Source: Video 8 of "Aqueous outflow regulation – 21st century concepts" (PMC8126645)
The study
A review proposing that aqueous humor leaves the eye through a pump-conduit system, in which ciliary muscle tension acts on the trabecular meshwork and Schlemm's canal. It draws on clinical observation, microscopy, OCT and videos of fresh tissue.

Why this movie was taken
It belongs to the part on treatments, which asks whether micropulse transscleral laser acts on the ciliary muscle as the drug pilocarpine does. Radial sections of the limbus, 2–3 mm thick, were cut from primate eyes (species not stated) obtained immediately after death. A laser probe is placed on the sclera, as in the clinic, and the section is filmed in real time in ordinary light, without fluorescent markers. It is an edited presentation with title cards, labels, replays and an end card; the opening card combines several stills. In the labelled view the brown ciliary body is at the top, the white sclera across the middle, the cornea at the right and the probe below; a red arrow marks the laser path. A small scale bar appears, but its value is hard to read. Frame timing is not given.

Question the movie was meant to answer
Does applying the laser through the sclera change the shape or position of the ciliary muscle and nearby outflow tissues, and if so, where and in which direction?

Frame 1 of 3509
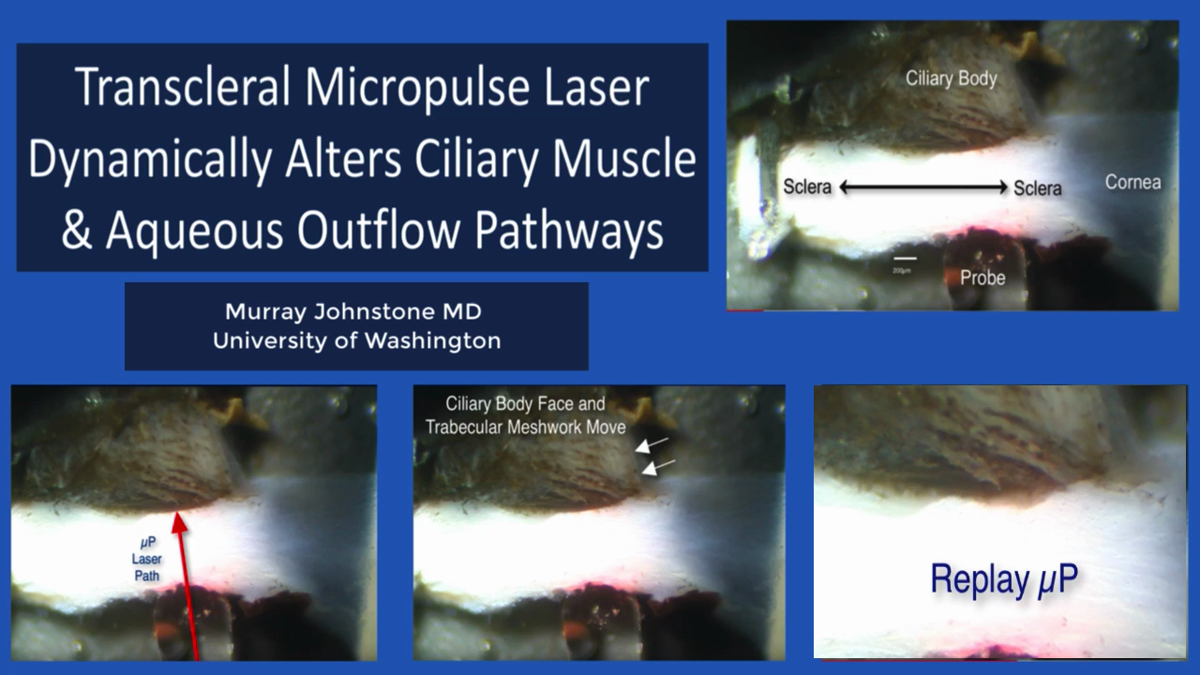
The ciliary muscle and the aqueous drainage tissue lie together in this slice of primate limbus. In the living eye, longitudinal muscle fibres anchor near the scleral spur and, through tendons, in the trabecular meshwork. From other work, muscle tension, as with pilocarpine, draws the spur and meshwork backward and inward, spreading the meshwork and holding Schlemm's canal open so aqueous can leave (PMC10607137).

The opening views show the brown, pigmented ciliary body lying along the inner face of the dense white sclera, its streaked bundles converging toward the corneal junction, where the meshwork should sit; the canal itself cannot be made out. The probe presses on the outer sclera, and the arrow runs across its full thickness to the base of the muscle. Near-infrared light, the usual choice for this treatment, would cross the collagen with much scattering and be absorbed mainly by ciliary melanin, so heating should begin there.

The tissue is fresh but has no blood flow, nerve supply or eye pressure, so any movement must arise from the tissue itself: muscle shortening, or passive shrinkage of heated collagen and protein. The captions announce that the ciliary face and meshwork move, but this first view establishes only the anatomy, not a response or its direction.

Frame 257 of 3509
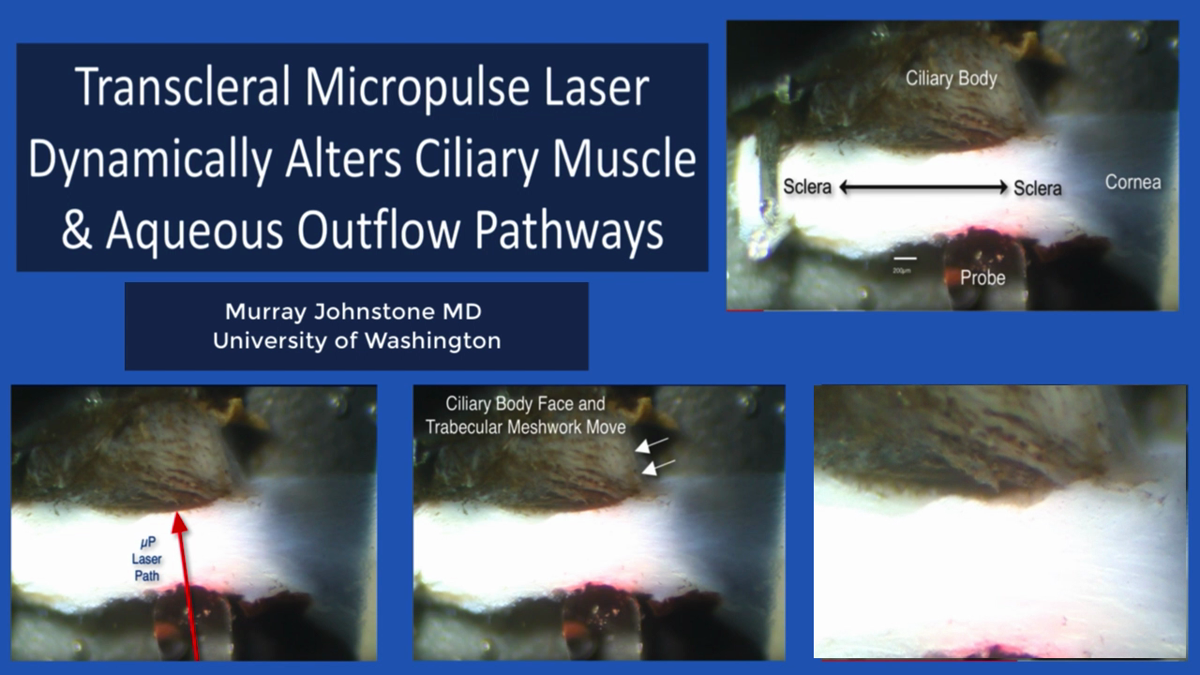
Heating is the likely cause of a local response at the scleral base of the ciliary muscle. One panel of the opening card is a running clip, and in it the bundles nearest the sclera change from distinct strands to a paler, crumpled cluster, and a tan zone spreads from the muscle base over the adjoining inner sclera. The change sits in the region the laser arrow points to, while the scleral wall nearer the probe shows no comparable change, which fits absorption by ciliary melanin.

The response also reaches the drainage region. The pigmented line and specks near the corneal junction are drawn backward toward the altered patch and a little inward, by the same amount in both complete runs. They stay sharp and lie outside the paled tissue, so they are probably pulled rather than heated.

The paling and crumpling probably reflect protein coagulation and shrinkage; this small view does not separate that from active shortening of muscle fibres. The muscle has its starting form again now because the clip loops: this is one response repeated, not relaxation.

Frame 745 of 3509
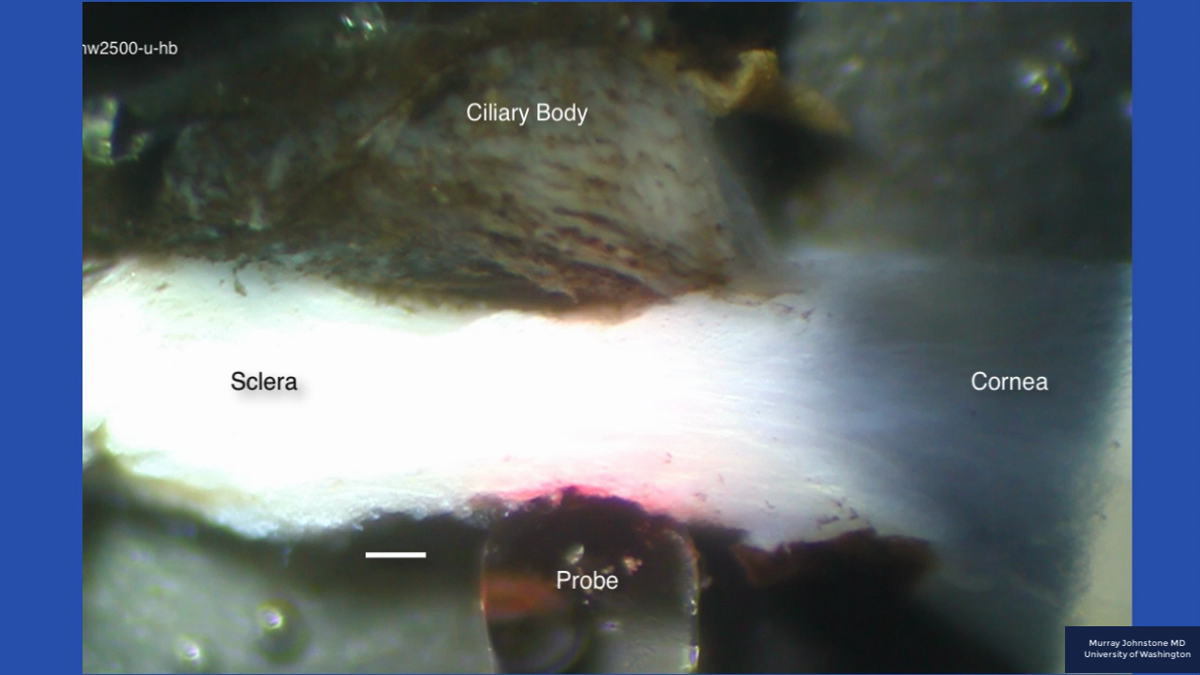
The tissue shows no response yet. This larger view gives the state before the response described earlier: long, pale, separate muscle strands with dark streaks between them converge along the inner sclera toward the corneal junction, and the muscle's anterior face slopes freely into the anterior chamber space. The probe sits opposite the muscle's scleral base, so the beam should reach that attachment first. The glow where it touches the sclera is probably scattered aiming light, not heated tissue.

The cards give 2.35 J for this experiment, about 48% above the roughly 1.59 J of clinical treatment. Each 0.5 ms pulse is followed by 1.1 ms off, for 3 s. Single melanin granules can cool in that gap, but bundles 100 µm or more across need tens of milliseconds, so heat probably builds up in the muscle and spreads up to about a millimetre. With no blood flow to carry heat away, the response may exceed a patient's.

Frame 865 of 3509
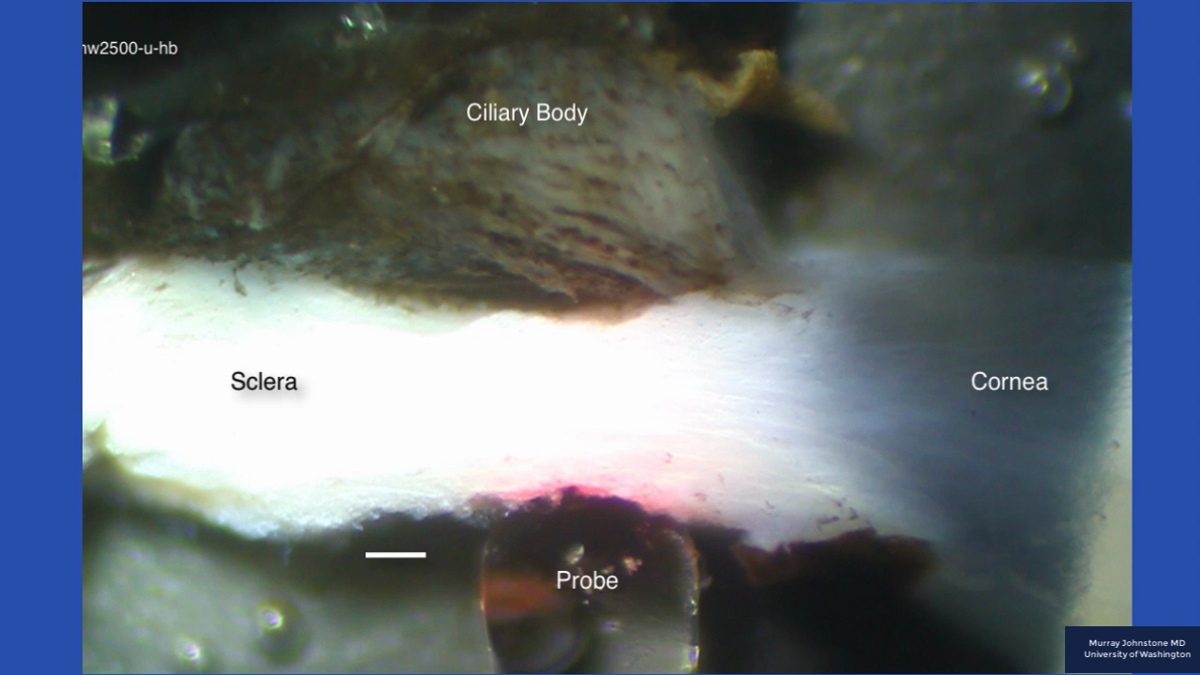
The tissue has still not responded: the ciliary muscle bundles, their attachment along the inner sclera and the free anterior face keep the same shape and position throughout, while pointers pick out the probe, cornea, sclera and ciliary body in turn. The view may be a held frame, so this stillness gives a reference shape but does not prove that the unlasered muscle stays at rest.

The labels do make the route of the light clearer. The probe sits behind the clear cornea, against opaque sclera. From other work, scleral collagen fibrils vary in width and spacing and so scatter light, whereas the cornea's regular fibrils let it pass. The beam therefore probably broadens on its way to the pigmented muscle base, heating a patch wider than the arrow suggested. Shortening or shrinkage there should show as displacement of the bundles and the anterior face from their present outline.

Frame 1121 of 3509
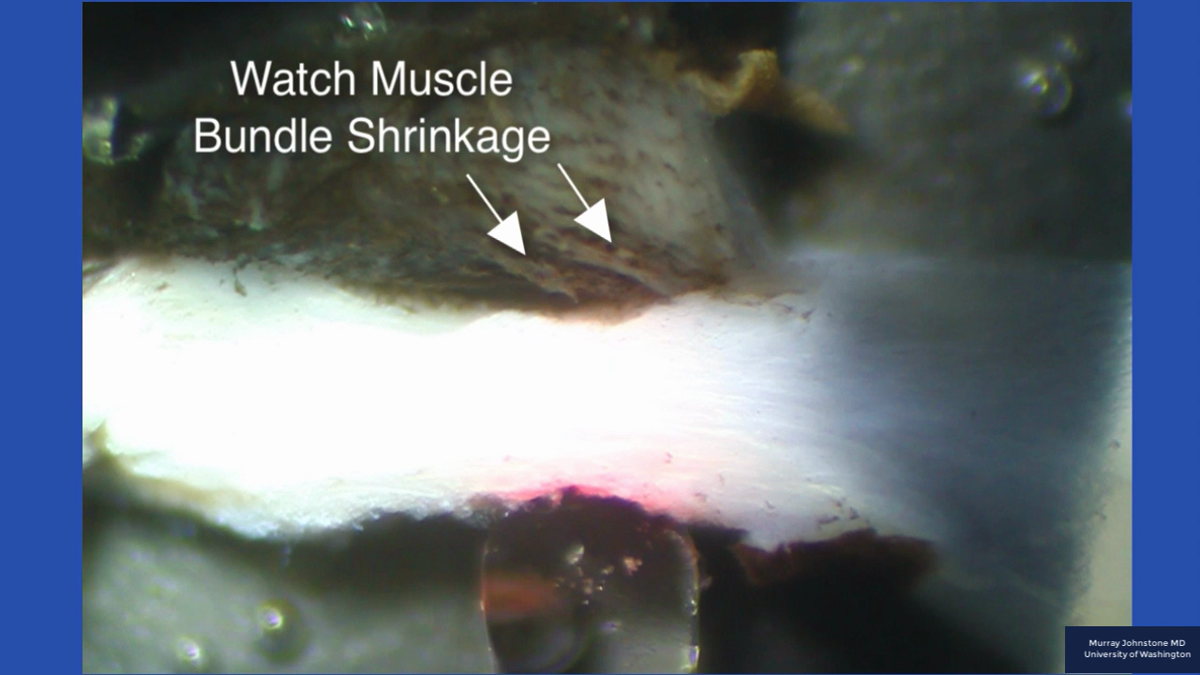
The muscle has not responded, but these are held pre-exposure views, so their stillness carries no information. The bundles, their scleral attachment and the free anterior face keep their outlines while the laser path and then two strands near the scleral attachment are pointed out. Those strands are probably outer, longitudinal fibres, the set whose pull reaches the scleral spur and meshwork, and the path arrow ends close to them.

The strands look pale, with dark streaks between them. In primates, smooth muscle bundles are separated by connective tissue containing melanocytes, so the pigment may lie largely between the bundles. Light would then heat these partitions first, and heat would conduct into the muscle.

"Shrinkage" is the caption's word and does not settle the mechanism. Active contraction should shorten bundles, thicken them and be able to relax; heat-denatured protein and collagen should shrink, turn paler and stay that way.

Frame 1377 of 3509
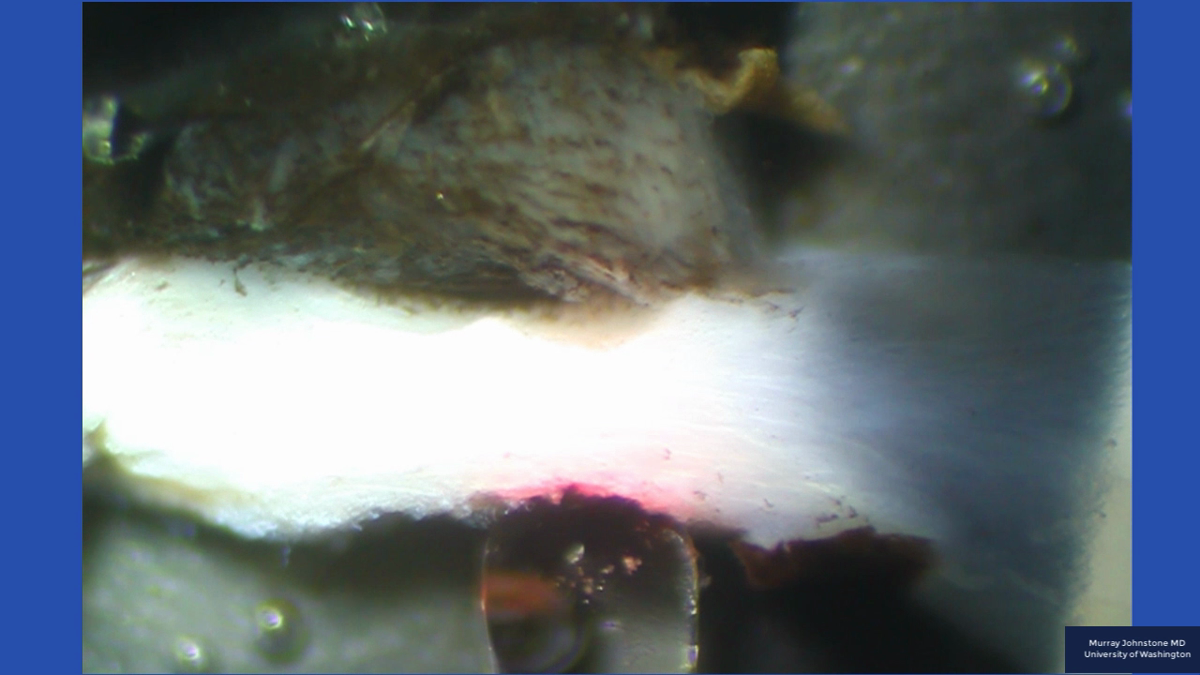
The outer muscle bundles shrink where the laser path meets the ciliary muscle, most likely because heat denatures their protein and connective tissue. As a reddish tint, probably scattered aiming light, leaves the muscle base, the two long strands begin to retract. Over roughly the next 50 frames they draw into a short, pale, crumpled knot, and a darker gap opens on its posterior side; then the knot stops changing and does not relax. That favours coagulation over contraction of living muscle, though a brief watch cannot exclude sustained shortening. A tan zone deepens into the inner sclera after the strands have started to crumple. Heated collagen can lose its ordered fibrils and scatter less light, so pigment behind may show through.

The pull reaches the drainage tissue. The pigmented line and specks beside the meshwork move backward by about 7–8% of the probe's width and keep nearly all of that shift. The probe, the posterior sclera and the outer part of the wall stay almost in place, so this is not drift.

The limbal wall also bows inward by up to about 3% of the probe's width, then settles more than half of the way back, so part of the deformation is reversible. Inner bundles keep their pattern but are dragged outward toward the knot.

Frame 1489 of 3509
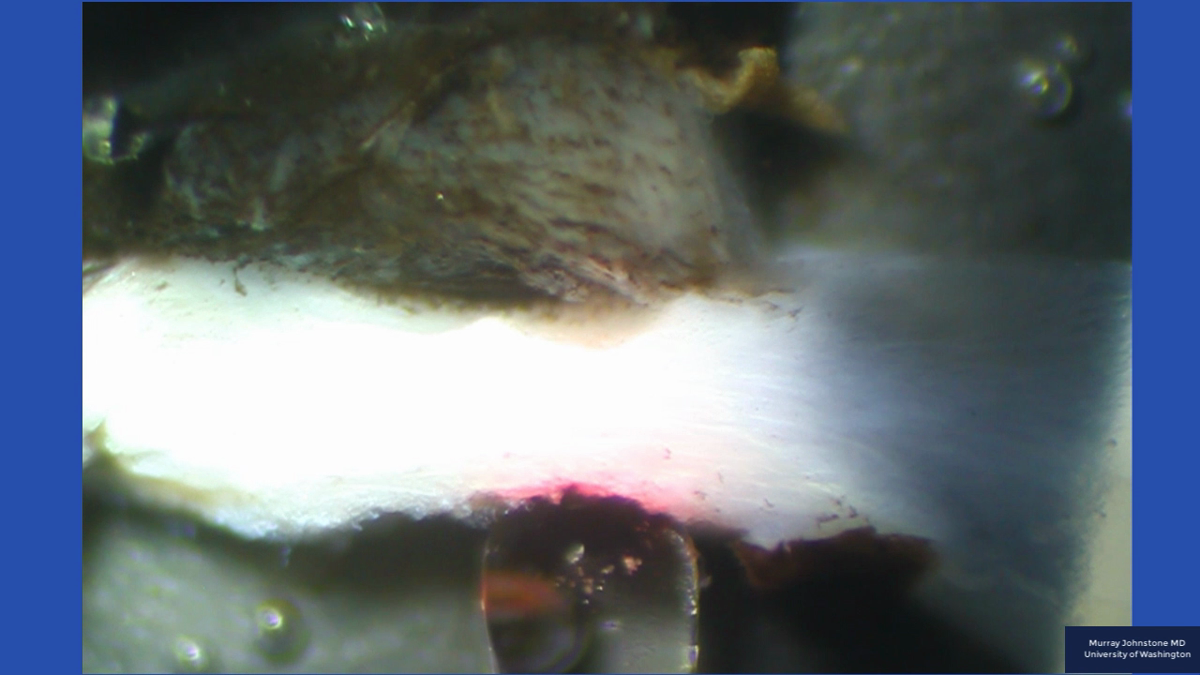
The ciliary muscle base responds first and the neighbouring inner sclera follows, as expected if the pigmented muscle absorbs the light and heat then spreads outward. This is a replay of the same exposure, so it shows neither recovery nor a second response. The outer strands begin to pale and crumple as the reddish tint leaves the base, and the sclera's inner edge does not deepen until roughly 20–30 frames later. The tan zone then advances to about one-seventh of the scleral thickness and nearly stops.

The lag fits heat conducting from the muscle into collagen, which probably loses scattering as it denatures. The slowing coincides with the tint's return, so it may mark the end of firing rather than heat simply running out of reach. Outward displacement of muscle is less likely, because the zone is largely smooth and carries no strands, though overexposure of the sclera blurs its true edge.

The tissue beside the meshwork starts moving backward before the tan zone deepens, which points to the shrinking muscle, not the sclera, as the first source of the pull. The inward bow of the wall again builds while the strands shorten and subsides once they stop.

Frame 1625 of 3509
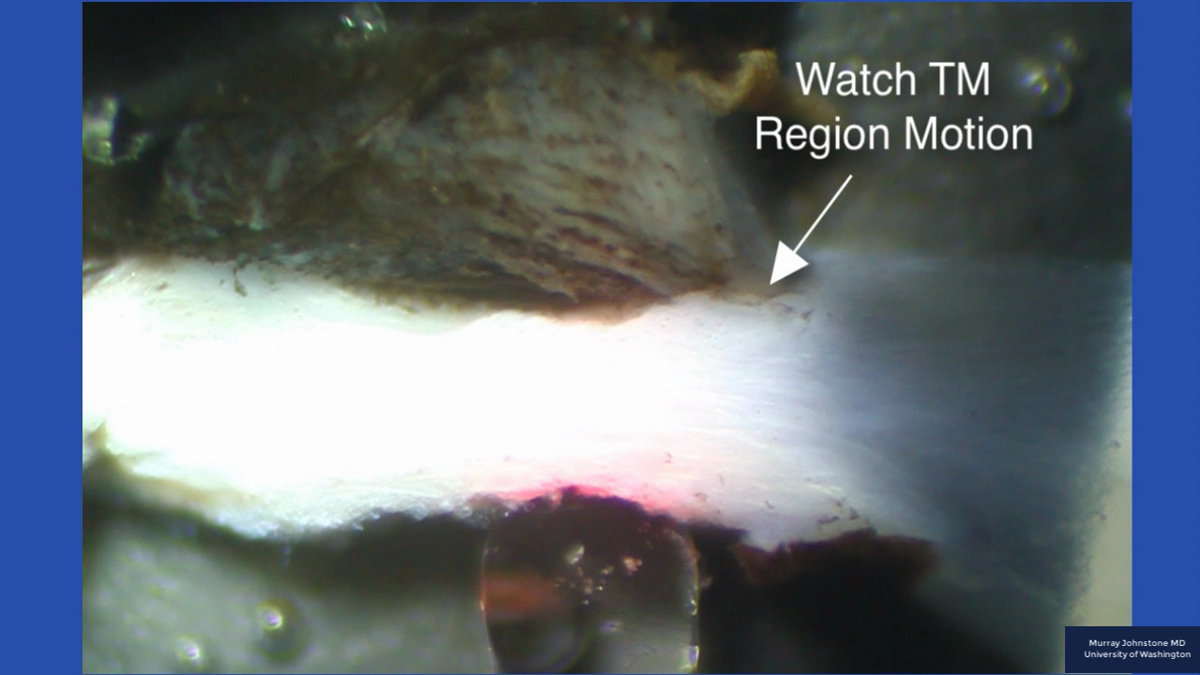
The outer muscle bundles again shrink before the inner sclera changes. This is another replay of one exposure, so it confirms the order but adds no independent response, and the reset at the end is not recovery. Separate strands give way to pale, crumpled fibres while the tan scleral zone is still shallow; that zone then deepens and nearly stops, which still fits heat spreading outward from the absorbing muscle.

The arrow now identifies the trabecular meshwork region, just ahead of the muscle tip and outside the visibly altered patch. Tissue there does move: its fine pigmented line and the neighbouring scleral specks slide backward toward the knot, the line slightly farther than the specks in front of it. The shift fades with distance from the shrinking muscle, which is what a pull passed along fibres, tendons and the inner wall should produce. The label appears only after the tissue has been reset, so the movement it announces belongs to the pass just shown.

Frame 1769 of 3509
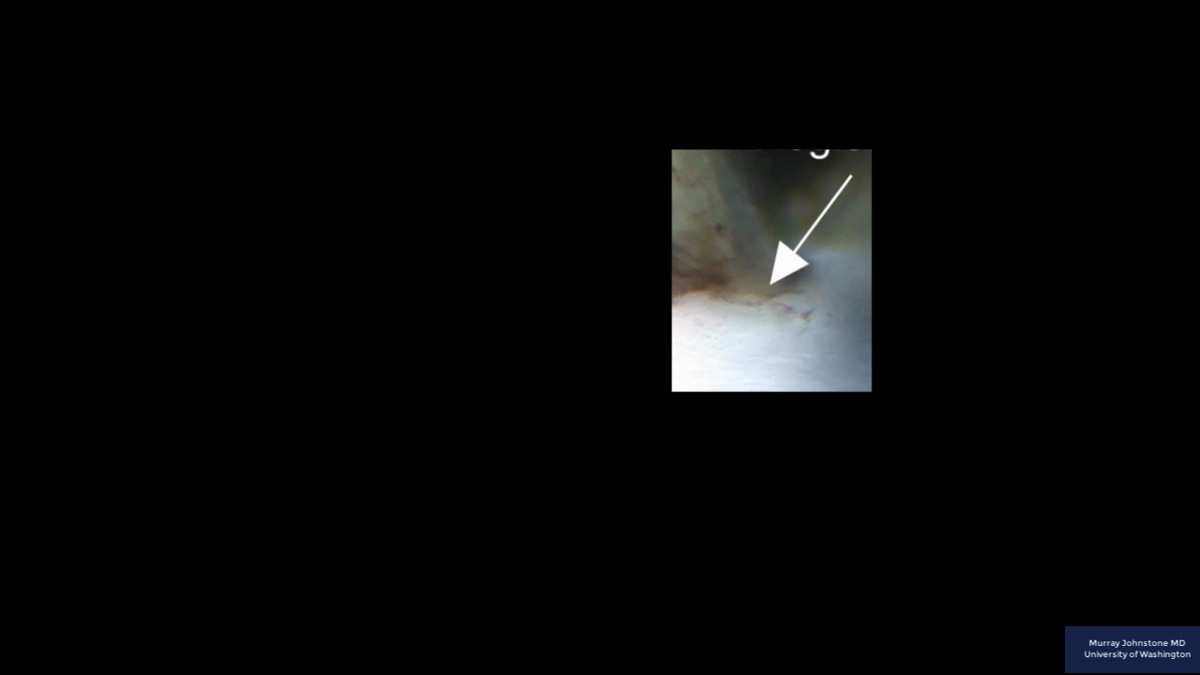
The trabecular meshwork region does not move here because the view is a held frame of the tissue before exposure. The fine pigmented line and the specks in the adjoining sclera lie exactly where they did before heating. The muscle base is finally masked, leaving only the muscle tip, the root of its anterior face, the meshwork and the sclera beside it, so that any motion can be judged away from the crumpling bundles.

A pull from the muscle should carry the meshwork backward and inward relative to the outer wall; if inner and outer tissue moved together, the whole slice would be drifting or bending. Passive shrinkage of heated bundles could pull through the same tendons, so motion here would not by itself prove contraction. Cutting a slice also removes the eye's circumferential support and pressure, probably making such motion easier than in a patient.

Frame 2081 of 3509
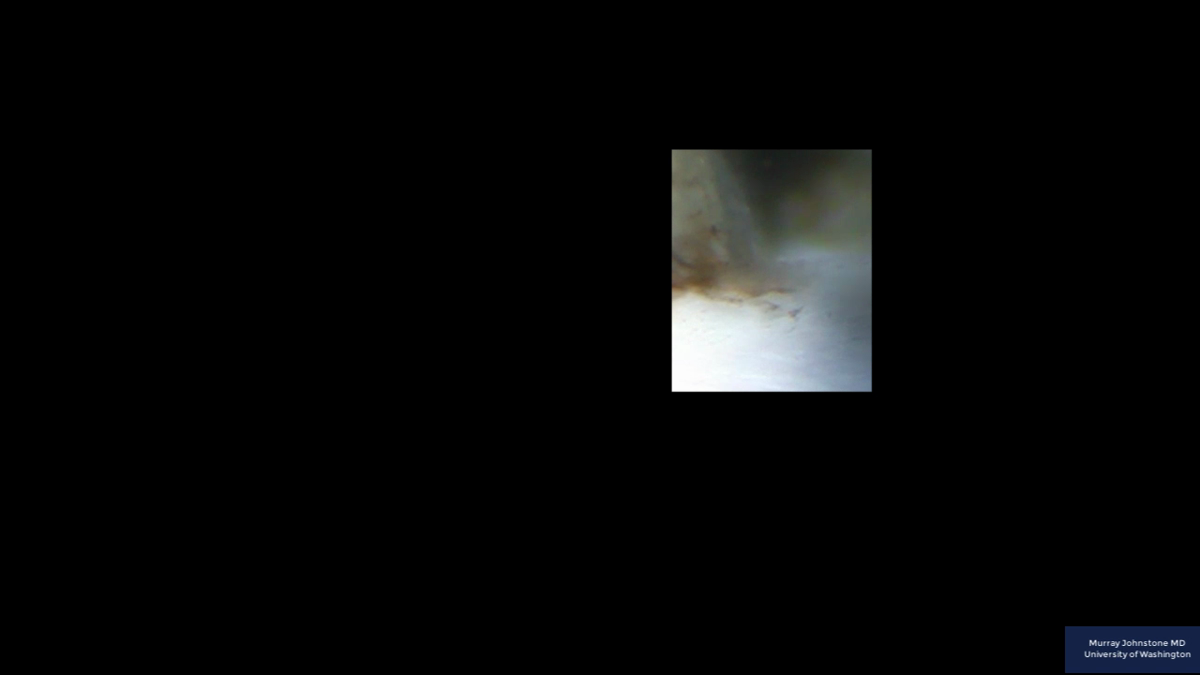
The tissue around the trabecular meshwork is drawn backward toward the heated muscle, most likely by a pull passed through muscle fibres, tendons and the inner wall. With the base masked and the exposure replayed twice, the pigmented line at the meshwork and the specks just outside it shift posteriorly by about 7–8% of the probe's width, and brown pigment gathers at the muscle tip. The movement is greatest at the inner surface and fades to almost nothing about a third of the way across the wall. Such a gradient means the tissue is sheared; drift of the whole slice would have carried the deeper fibres too.

There is also a smaller inward movement. It peaks with the backward shift and then mostly subsides, and the wall beneath shares nearly all of it, so it looks like bowing of the limbus rather than meshwork separating from sclera.

The directions resemble those expected with pilocarpine, but shrinking, coagulated bundles could pull the same way. The forward returns are replay resets, so they do not show relaxation, and canal opening is not visible. One faint dot farther forward stays fixed while tissue around it moves; it is probably a blemish in the optics and cannot serve as a reference.

